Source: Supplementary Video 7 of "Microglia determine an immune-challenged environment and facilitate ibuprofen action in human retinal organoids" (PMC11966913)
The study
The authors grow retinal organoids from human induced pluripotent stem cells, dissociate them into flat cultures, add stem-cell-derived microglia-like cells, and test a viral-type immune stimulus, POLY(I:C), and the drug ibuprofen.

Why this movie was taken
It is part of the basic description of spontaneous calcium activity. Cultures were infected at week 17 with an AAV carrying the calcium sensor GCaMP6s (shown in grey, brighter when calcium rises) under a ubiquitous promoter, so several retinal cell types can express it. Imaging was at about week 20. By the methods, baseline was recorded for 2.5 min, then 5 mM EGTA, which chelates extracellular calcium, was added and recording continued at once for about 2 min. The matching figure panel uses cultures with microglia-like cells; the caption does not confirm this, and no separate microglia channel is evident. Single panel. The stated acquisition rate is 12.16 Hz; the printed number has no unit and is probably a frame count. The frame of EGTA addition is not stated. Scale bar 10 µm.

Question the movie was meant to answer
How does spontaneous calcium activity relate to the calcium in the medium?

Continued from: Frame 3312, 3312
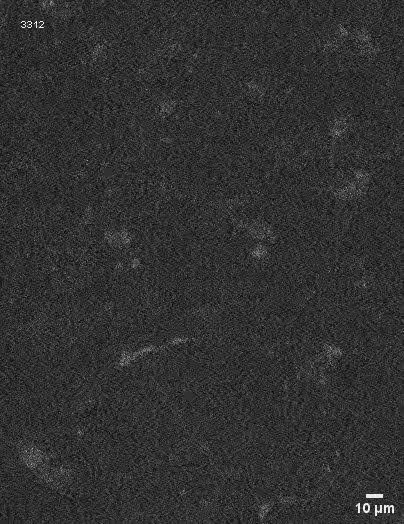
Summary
Human retinal cells in this flat culture generated calcium transients largely on their own schedules, and these stopped at an abrupt event between 1986 and 1992, about 164 s if the clock counts frames. Before it, somata and neurites rose within a second or two and cleared over several: a cell with radiating processes from 174, a soma beneath the long neurite at about 912, 1212 and 1788. A neuron-like cell near the upper edge fired at 1326, 1476, 1590 and 1686, then cleared its load by about 1884. The long neurite, branched soma and lower-left fine neurite fired together throughout, probably one neuron or tightly coupled cells. The curved process fired separately, about every 15 s, and the bright cell followed a third timetable, so focus shifts do not explain these signals. Depolarisation opening calcium channels probably drove the fast onsets. At the jump the bright cell lost about five sixths of its glow, probably at EGTA addition. None of these neurons fired again through 3312, but a few other sites produced slow, mostly weaker rises.

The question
Largely yes for the fast events. Normal firing until 1986 and about 109 s of silence afterwards suggest that neuronal activity depends on calcium in the medium, which could drive events directly or refill stores and support transmitter release. The glow of several active cells also fell below its earlier minimum. In the same study's tetrodotoxin movie transients stop too, but the resting glow does not fall, so EGTA does more than silence spikes. Slow rises near 2100, 2130, 2184, 2430, 2544, 2640, 2796, 2900 and 3084 show that not all calcium activity needs outside calcium at once.

The causal link is incomplete: the addition time is inferred, a recording pause probably hides the fall, and a small shift in position and focus accompanies it. Neither a vehicle addition nor a washout is shown.

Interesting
After the jump, cells with little earlier activity rose and fell slowly, over 2–3 s each way, and some recurred two or three times. Store release in glia-like cells is a guess; a new focal plane is an alternative. Store depletion with thapsigargin and glial staining would test it.

The curved cell fired 11 times at 15 ± 3 s, far more regularly than its neighbours. An intrinsic pacemaker or a store–entry cycle could set this; its independence is clear, its mechanism unknown. Patch recording with L-type blockers or store depletion would separate them.

The bright cell moved about 2.5 µm at the jump, then slid a further 4–5 µm while its process shortened by about a tenth and became beaded. Several somata barely moved. Weakened calcium-dependent cadherin adhesion, or neurite stress, may let it retract; vehicle addition, z-stacks and cadherin staining would help.

